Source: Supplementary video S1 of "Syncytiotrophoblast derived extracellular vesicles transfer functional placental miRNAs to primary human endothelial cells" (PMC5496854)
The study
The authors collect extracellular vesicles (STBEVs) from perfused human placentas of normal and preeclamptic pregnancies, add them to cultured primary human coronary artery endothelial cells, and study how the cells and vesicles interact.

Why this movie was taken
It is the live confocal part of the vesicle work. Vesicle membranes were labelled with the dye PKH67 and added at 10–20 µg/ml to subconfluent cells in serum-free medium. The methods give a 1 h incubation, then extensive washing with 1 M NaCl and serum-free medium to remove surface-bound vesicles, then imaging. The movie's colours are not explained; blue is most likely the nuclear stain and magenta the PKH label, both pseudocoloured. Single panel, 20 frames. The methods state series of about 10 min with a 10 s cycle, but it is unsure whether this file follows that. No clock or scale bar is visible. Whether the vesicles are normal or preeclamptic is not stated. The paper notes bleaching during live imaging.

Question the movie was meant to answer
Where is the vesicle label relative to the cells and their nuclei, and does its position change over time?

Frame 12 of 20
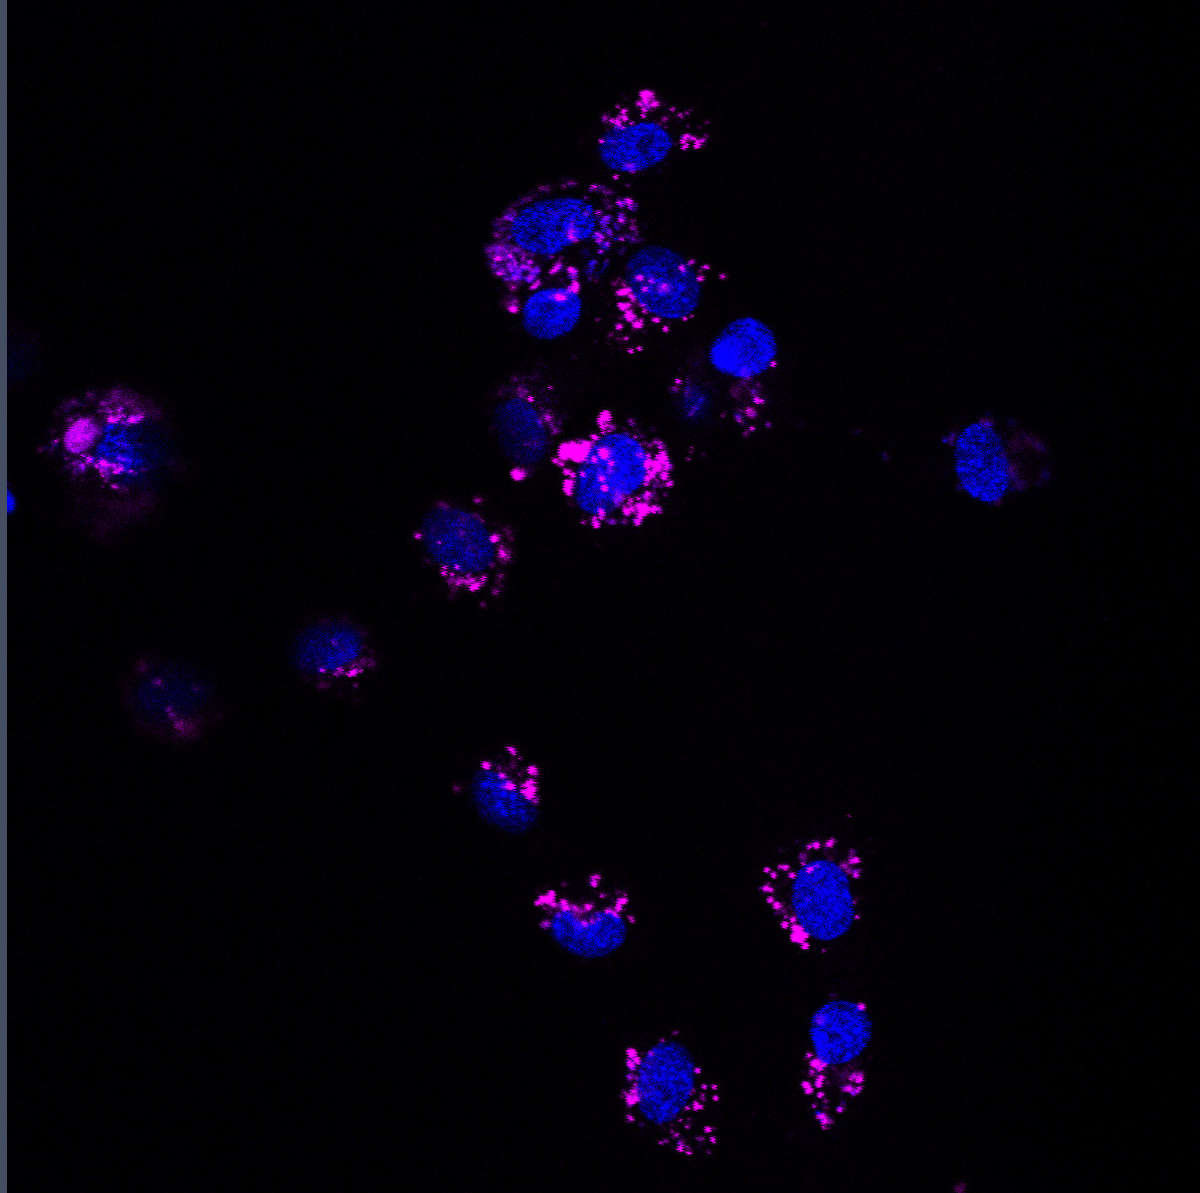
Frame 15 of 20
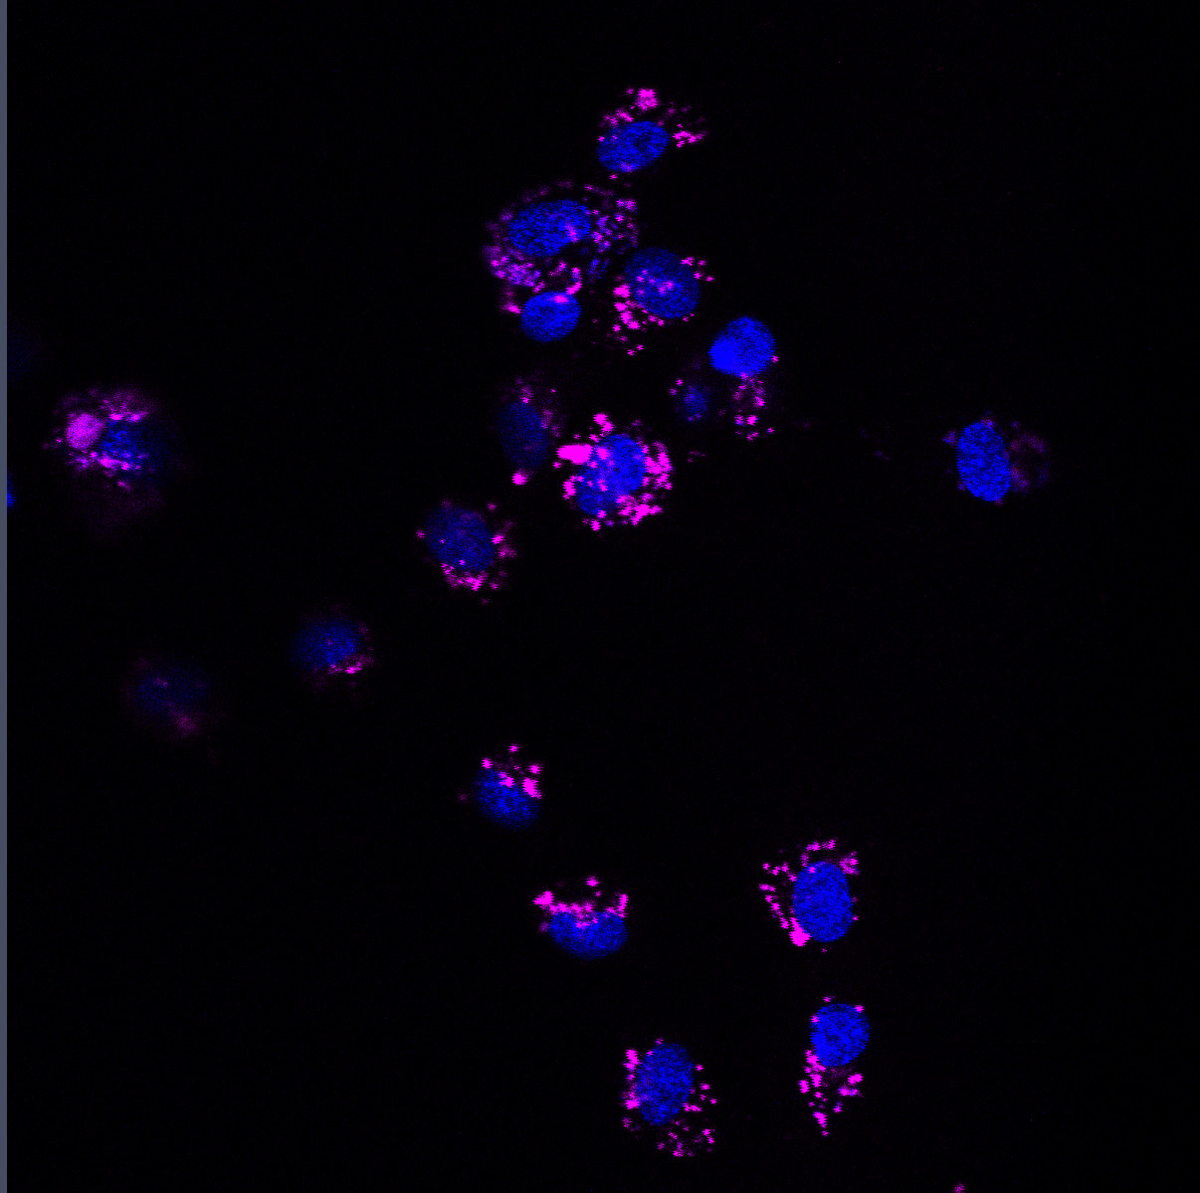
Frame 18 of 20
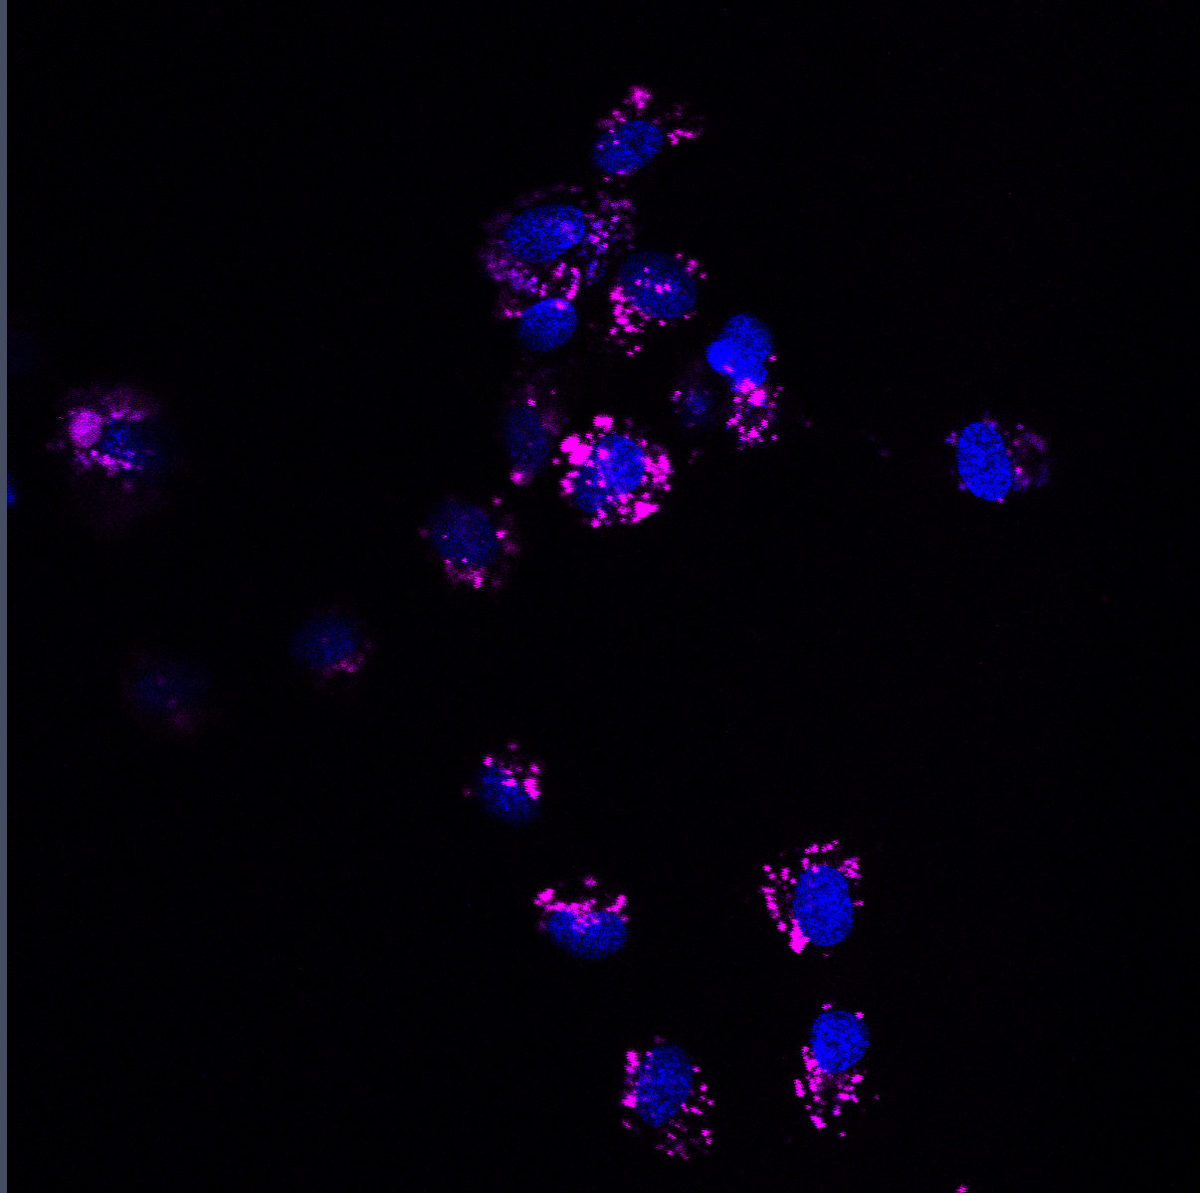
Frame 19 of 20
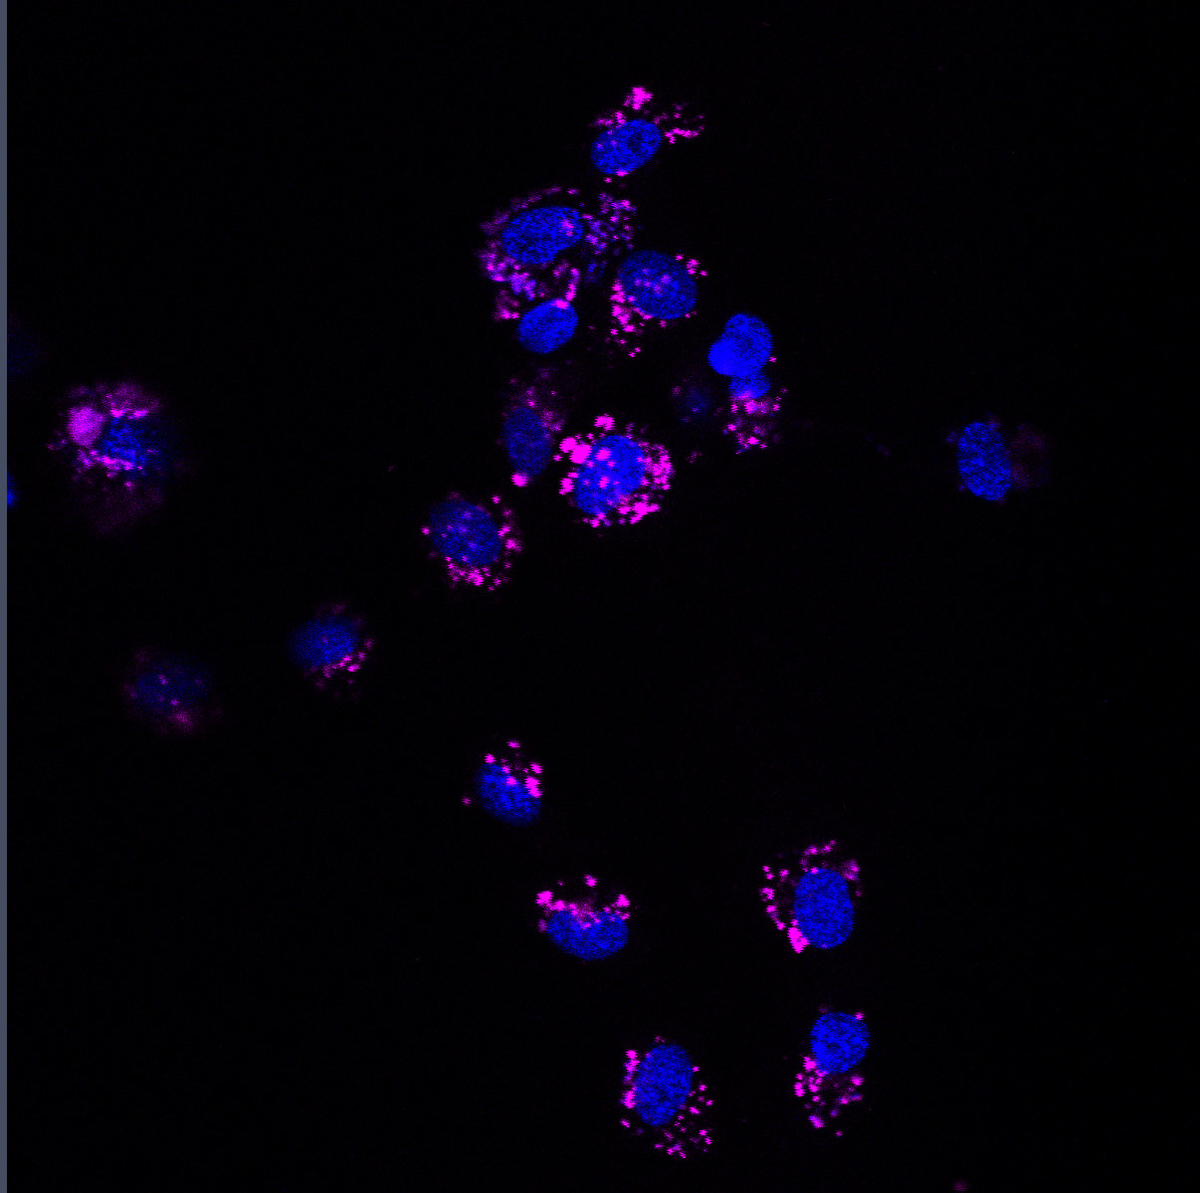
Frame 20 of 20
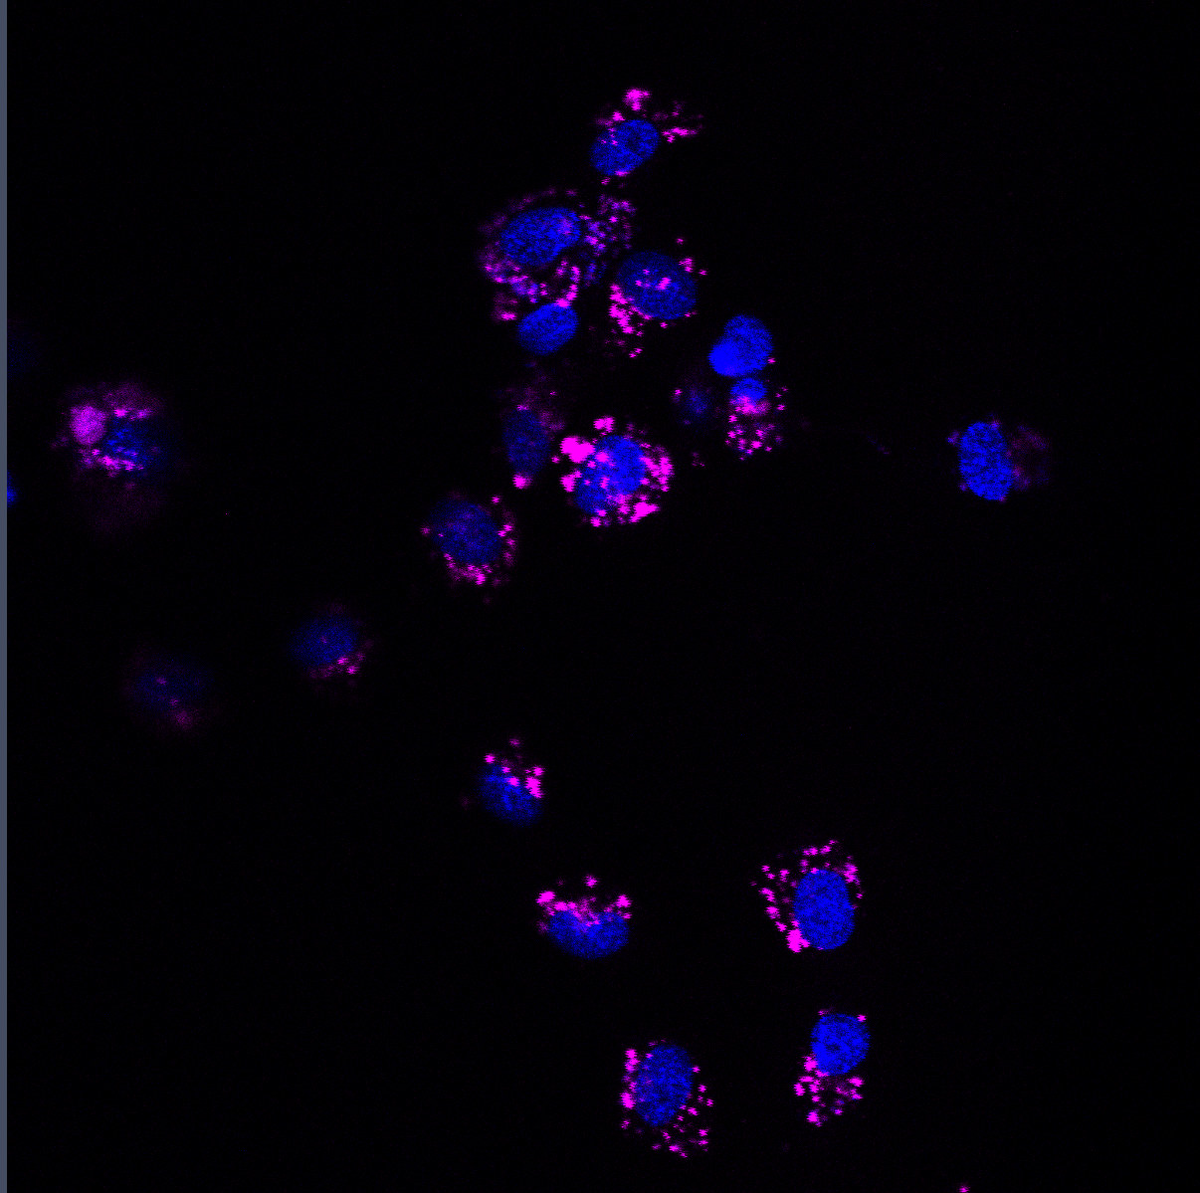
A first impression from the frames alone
A rounded nuclear-stained body appears and separates beside a growing vesicle pool. Frames: the nucleus becomes pear-shaped, a lobe reaches into the pool at frame 18, pinches at 19, and is a separate small body by frame 20, brightening while most nuclei dim. The PKH67 pool here rises far more than elsewhere. Inference: a second cell climbing into the plane explains both the body and its pool most simply; nuclear budding, fragmentation, or a dividing or binucleate cell remains possible. The main nucleus also looks smoother and brighter than most others, which could mean condensed chromatin but is not specific.

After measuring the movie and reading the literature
A second nuclear body emerges beside one nucleus
In one of 17 followed nuclear objects, a small nuclear-stained body appears at the edge in the last frames, most likely because another cell partly overlapping it moved sideways and into the thin focal plane with its vesicles, although one flat image plane cannot prove that two cells are involved.

What cannot be settled comes first: with one optical plane, no membrane or lamin marker and no vesicle-free control, the movie cannot prove how many cells are involved. There is one event, in one of 17 tracked nuclear objects.

The event is real in the pixels. A nuclear-stained body emerges from the lower edge of one sparsely labelled nucleus in frames 17-18, shows a neck in 19 and is nearly separate in 20, beside a growing pool of PKH-labelled vesicles. It covers about a quarter of the main nucleus. It does not brighten once formed (mean 160 in both frames 19 and 20), and most of the dimming elsewhere follows focus, as 15 of 16 other nuclei are near their first brightness in frame 19.

Is the nucleus splitting? Three measurements lean against it. The main nucleus loses nothing measurable in this plane: a loss the size of the body would be 6.8 standard deviations, and frames 19 and 20 lie at +1.8 and -1.1. The pool moves 19 px relative to this nucleus over frames 16-20, while pools in ten other cells move 1-7 px relative to theirs; a vesicle spot on the nucleus's rim stays with it. And in frame 1, label signal reaches 15-20 px inside this nucleus at a level above that in four of four comparison nuclei, as if the pool's cell already overlapped it in depth.

Some results weaken the case. The apparent inverse link between pool brightness and focus vanishes when the event frames are left out (r = -0.08), so I no longer use it. Frame 18 is both the pool's peak and the strongest focus excursion. The top cell's label does not recover in frame 19. Part of the nucleus is saturated, a single plane does not conserve signal, and the main nucleus itself develops a notch.

The simplest account, at about 75%, is a second cell sliding out from above or below the first into the plane, its vesicles and then its nucleus becoming visible. This was the first reader's preferred inference. A second nucleus or lobe of the same cell is about 15%, and budding or fragmentation about 6%. Budding within minutes is known in cancer lines.

The paper's text, supplement and Fig. 3 do not describe the event. For this cell, then, the rise in vesicle signal should not be read as uptake or transport: movement and depth are mixed in. Nothing new about nuclei or vesicles is established.

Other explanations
One binucleate or lobed cell whose second nucleus or lobe swings into plane: about 15%. For: the main object is two-toned and develops a notch (solidity 0.98 to 0.954); touching nuclear pairs exist in Fig. 2a. Against: the pool shifts 19 px relative to the main nucleus while a rim spot stays with it; this does not prove a separate cell.
Nuclear budding, micronucleation or fragmentation: about 6%. For: lobe, neck and near-separation in order over f18-20; budding within 1-10 min is known in cancer lines. Against: no measurable loss from the main nucleus, one body only, pool signal over the nucleus at frame 1. A lobe extruded from out-of-plane nuclear volume would escape the loss test.
Focus shift with no cell movement: about 3%. For: large focus swings; f18 is the strongest excursion. Against: pool displacement here, and body present at f19.
Mitosis: about 1%; no condensation or metaphase figure seen.

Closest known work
Nearest: PMC3206950 (passages opened): interphase nuclear budding in live Hoechst-stained cancer cells within 1-10 min of serum or camptothecin. Same: a small DNA body beside an interphase nucleus over a few frames. Differs: cancer lines, blebbing and a lamin break shown; neither is imaged here and no loss is measured.
PMC10848534 (passages opened): moving, lobed and bridged nuclei in differentiating stem cells. Same: mobile nuclei. Differs: cell type, no vesicles.
PMC6296015 (passages opened): PKH26 vesicles in endothelial cells as LSM 710 z stacks, perinuclear label. Differs: stacks, no nuclear event.
PMC5624876 (passages opened): entosis in A431 and MCF7; inner cells can exit (4 of 13 traced). Same: two nuclei changing relation. Differs: tumour cells, hourly imaging, cell-in-cell shown; no evidence of it here.
What is left as new: nothing established. Vesicle-linked nuclear splitting did not appear in the seven searches, but it is not shown here either.

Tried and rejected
Pool-focus anticorrelation as evidence of different depth: withdrawn, absent outside the event frames. Bleaching as the main reason nuclei dim: rejected, 15 of 16 others are at least 0.89 of frame 1 at f19. PKH display colour as the body: rejected, R about 5-17 with B-R about 160-215 over most of it at f20. A faint full nucleus under the pool from frame 1: not found; residual blue at the site falls from 30 to about 8 (f10-12), partly as the main edge moves up, then rises to 23 by f17. Condensed chromatin: mean is the highest of 17 (168) but cv 0.37 is ordinary (0.25-0.49); not diagnostic. Vesicle uptake as the cause of the pool's rise: not favoured but not directly tested; surface vesicles had been washed off.

